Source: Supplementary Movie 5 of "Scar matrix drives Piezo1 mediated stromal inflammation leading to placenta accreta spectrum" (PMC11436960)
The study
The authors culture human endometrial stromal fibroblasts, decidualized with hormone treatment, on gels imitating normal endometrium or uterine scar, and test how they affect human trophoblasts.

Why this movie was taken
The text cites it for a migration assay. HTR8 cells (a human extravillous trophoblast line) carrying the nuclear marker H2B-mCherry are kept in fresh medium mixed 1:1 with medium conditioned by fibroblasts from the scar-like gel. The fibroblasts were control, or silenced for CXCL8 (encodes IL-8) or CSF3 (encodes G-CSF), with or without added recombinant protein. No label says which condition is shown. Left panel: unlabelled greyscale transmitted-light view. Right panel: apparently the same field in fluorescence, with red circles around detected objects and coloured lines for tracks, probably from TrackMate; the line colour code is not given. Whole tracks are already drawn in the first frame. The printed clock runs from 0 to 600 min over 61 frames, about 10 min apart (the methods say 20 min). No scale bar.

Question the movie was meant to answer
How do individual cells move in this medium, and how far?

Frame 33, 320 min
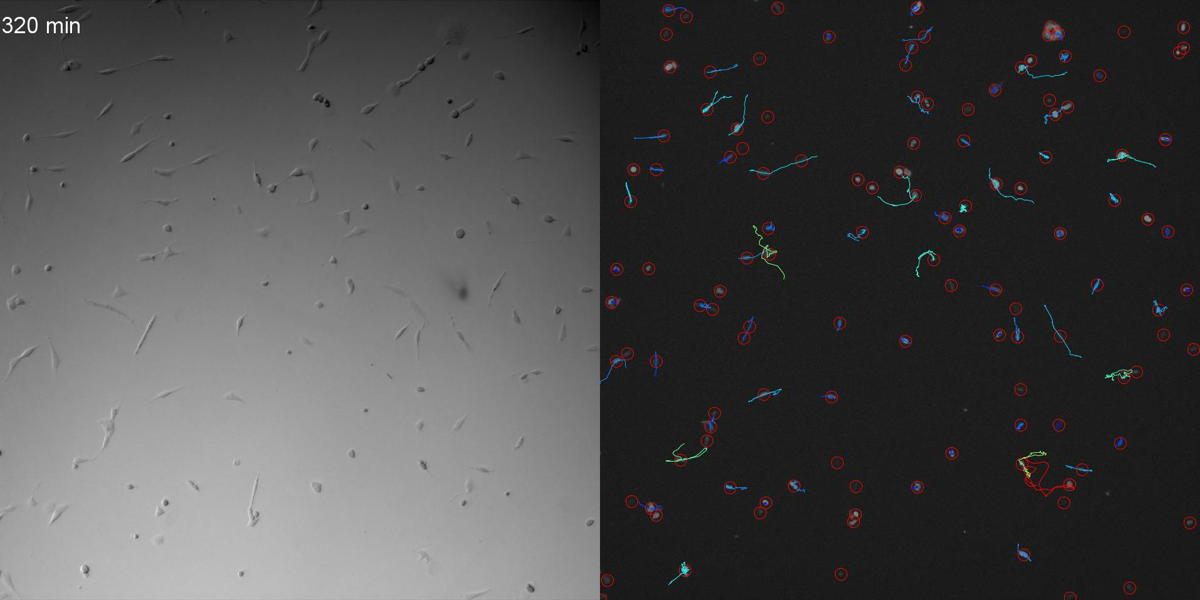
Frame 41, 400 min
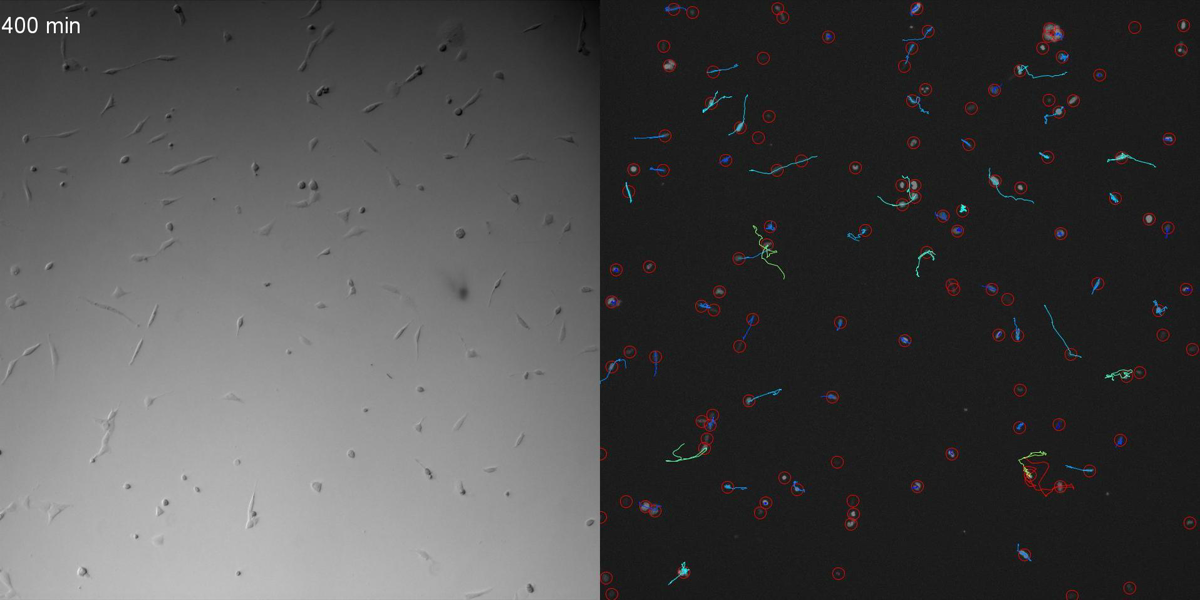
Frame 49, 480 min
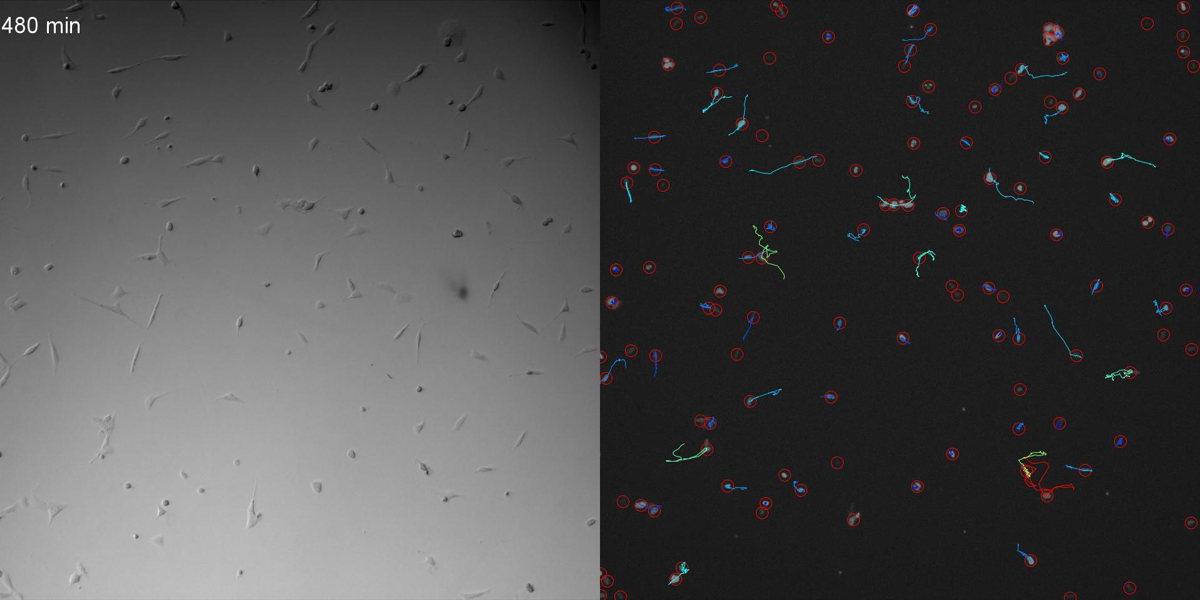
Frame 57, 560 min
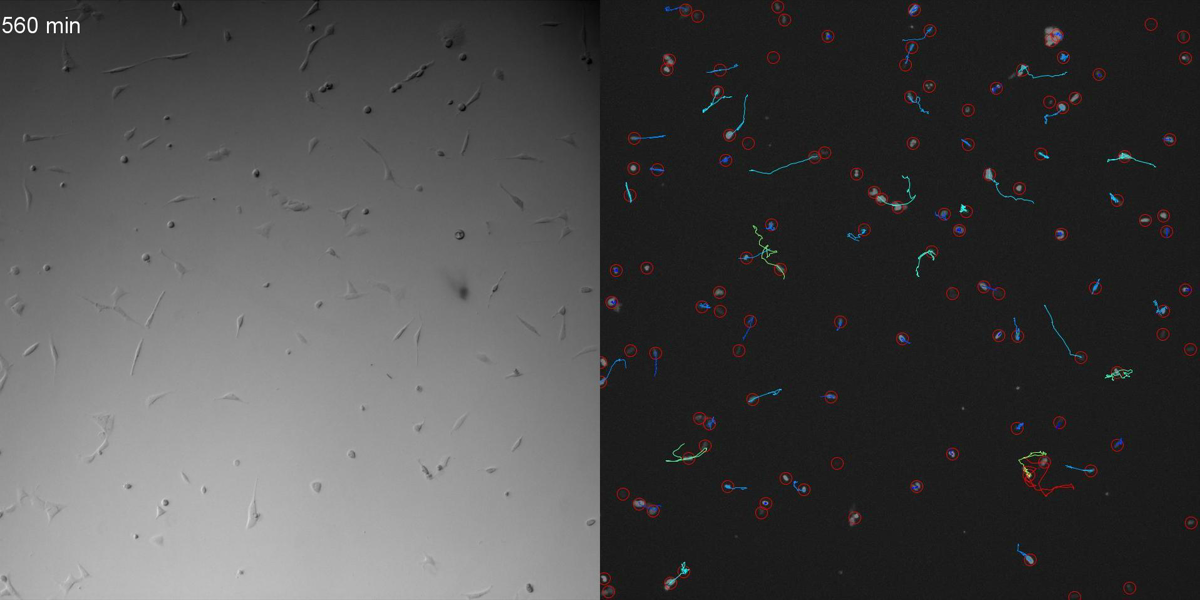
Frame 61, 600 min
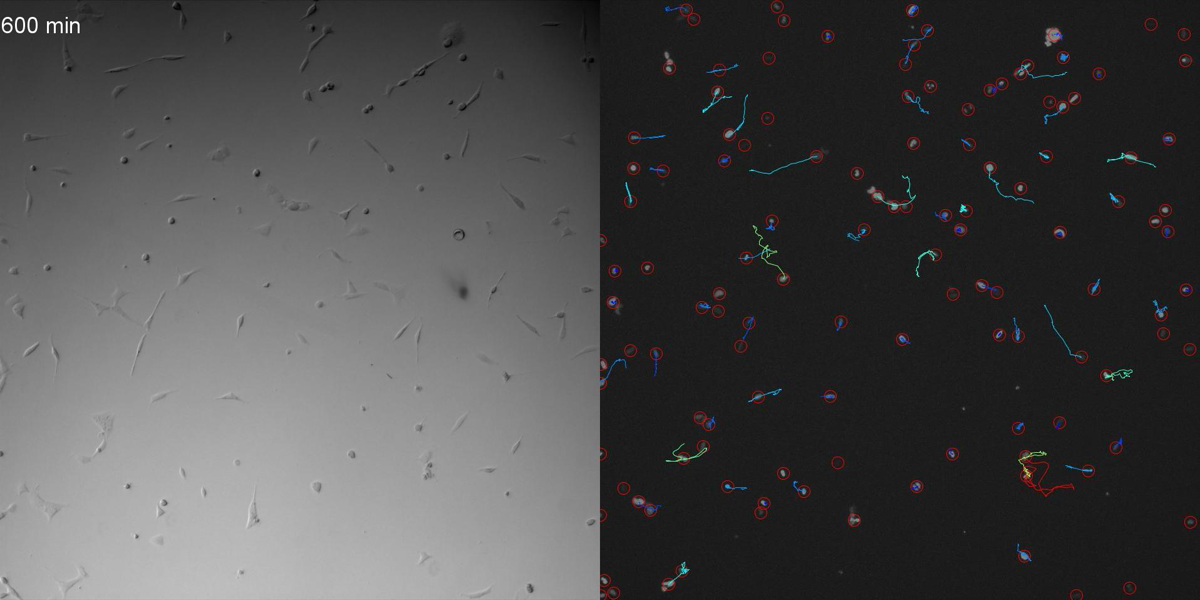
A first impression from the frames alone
A rounding pre-mitotic cell is reeled in by a thin thread, divides against the group, and its daughters join it. Seen: a cell rounds with dense H2B-mCherry by about 350 min and is drawn about four nuclear diameters toward the bright spindle as a thin thread shortens. It shows parallel chromatin bars near 420 min, and both daughters settle onto the group. Known: mitotic cells lose much of their adhesion but can keep retraction fibres. Inference: weak adhesion in mitosis may let a neighbour reposition a dividing cell, so division would recruit cells into a group. This displacement would be scored as migration although the cell was not crawling.

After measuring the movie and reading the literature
One dividing cell moved along a neighbour's shrinking tail
One trophoblast-line cell, joined to a neighbour by a thin thread for over two hours without moving, was carried about four nuclear widths towards it as it rounded up to divide and then divided beside the group, but this happened in only one of four attached dividing cells examined.

The event is real, but it is one event, and the field does not make it a rule. Of four attached dividing cells I found, only this one moved far while rounded. A second slid 18 px along a thread toward a large cell before rounding and only 4 px after it; two others divided in place, moving 2.8 and 0 px. Cutting the thread, or measuring force and adhesion, cannot be done on this movie, so cause remains inference.

A bright trophoblast migrates up to a small round cell, touches it and leaves a tapering tail between the two. For 140 min the tethered cell moves 1.4 px net. It starts to move as it rounds (7 px, 330-350 min), and H2B condenses into a plate. Over the next 70 min it moves 27-28 px, about four diameters of the bright nucleus. First the partner walks away and the cell follows; then the gap closes, from 32 px at the start to 8. Parallel chromatin bars appear at 420 min and two round daughters lie on the group. Their fates after about 490 min cannot be followed.

Stage drift is negligible, and three of four clearly H2B-positive loose cells stay within 1.4 px; the fourth moves 4.5. No protrusion is seen. The simplest account is retraction of a migrating neighbour's tail once its anchor, the round cell, loosened at mitosis. For it: three of three untethered mitoses moved 0-1.4 px, and one tethered, H2B-positive, non-dividing cell moved 2 px in 390 min. Against it: three of four attached mitoses moved little after rounding; another tethered non-dividing cell crept 14 px toward its partner; a mitotic cell with no neighbour tether moved 10 px, apparently along its own fibre; the focal cell's last step points away; and the thread is faint at its end just before contact, then unseen. One control I first used carries no H2B signal and is withdrawn.

Two statements in the first reading go too far. Recruitment of cells into a group by division rests on one case. And no drawn track lies on this cell's path, so counting as migration is not shown.

Fig. 3, Supplementary Fig. 4, the supplementary text, movie legends, review file and searched text do not mention it. The nearest paper opened, PMC7614879, shows retraction fibres anchoring mitotic cells and displacement when they are severed; towing by a neighbour's tail was not found in four searches. None of the four other movies viewed can test it.

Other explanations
(1) Mitosis coincidental: the tail would have shortened then anyway (20%). For: 3 of 4 attached mitoses moved little after rounding, and G crept along without mitosis. Against: 140 still minutes, then motion at rounding. (2) The cell snaps back on its own retraction fibre (13%). For: C moved 9.8 px, by eye along its own fibre. Against: a third of the distance; the focal thread tapers from the partner. (3) The thread let go and the late jump at f40-41 is recoil or the partner's own motion (12%). For: thread end faint at f39-40, none after f41. Against: directed motion had already begun. (4) Active crawling (4%). Against: smooth sphere, condensed chromatin, no protrusion. (5) Drift (1%). Against: 0.6 px, and three of four clearly H2B-positive loose cells nearly still.

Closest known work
Nearest opened: PMC7614879 (passages). Retraction fibres anchor mitotic cells to the substrate and guide the spindle; contractility can sever them, and daughters then fail to reoccupy the mother's footprint, with more displacement under Ras. Same: loosened mitotic anchorage allows displacement. Left as new: one case of a mitotic cell carried toward a neighbour whose tail joins them. Abstract openings only: PMC9106588, CDK1-cyclin B1 drives focal adhesion disassembly at mitotic entry; PMC4910015 and PMC7521479, edge retraction, fibres and spindle axis; PMC5702049, basal tethering of mitotic sisters in organoids. Nanotube reviews (openings) describe thin bridges, not hauling of a dividing cell. Four searches, not exhaustive.

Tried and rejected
Automatic detection of round cells and telophase pairs gave thousands of false hits, so mitoses were found by eye; the list is incomplete and the 1 of 4 is not a rate. A population test of 70-min net displacement found 0 of 270 chains at 28 px or more (95th percentile 13.7), but its windows include f36-43 and it failed to recover the focal cell itself, so it is invalid and not used. Control F dropped (no H2B). A round cell near (50,525) spread without dividing and was dropped. First crops were below the group.

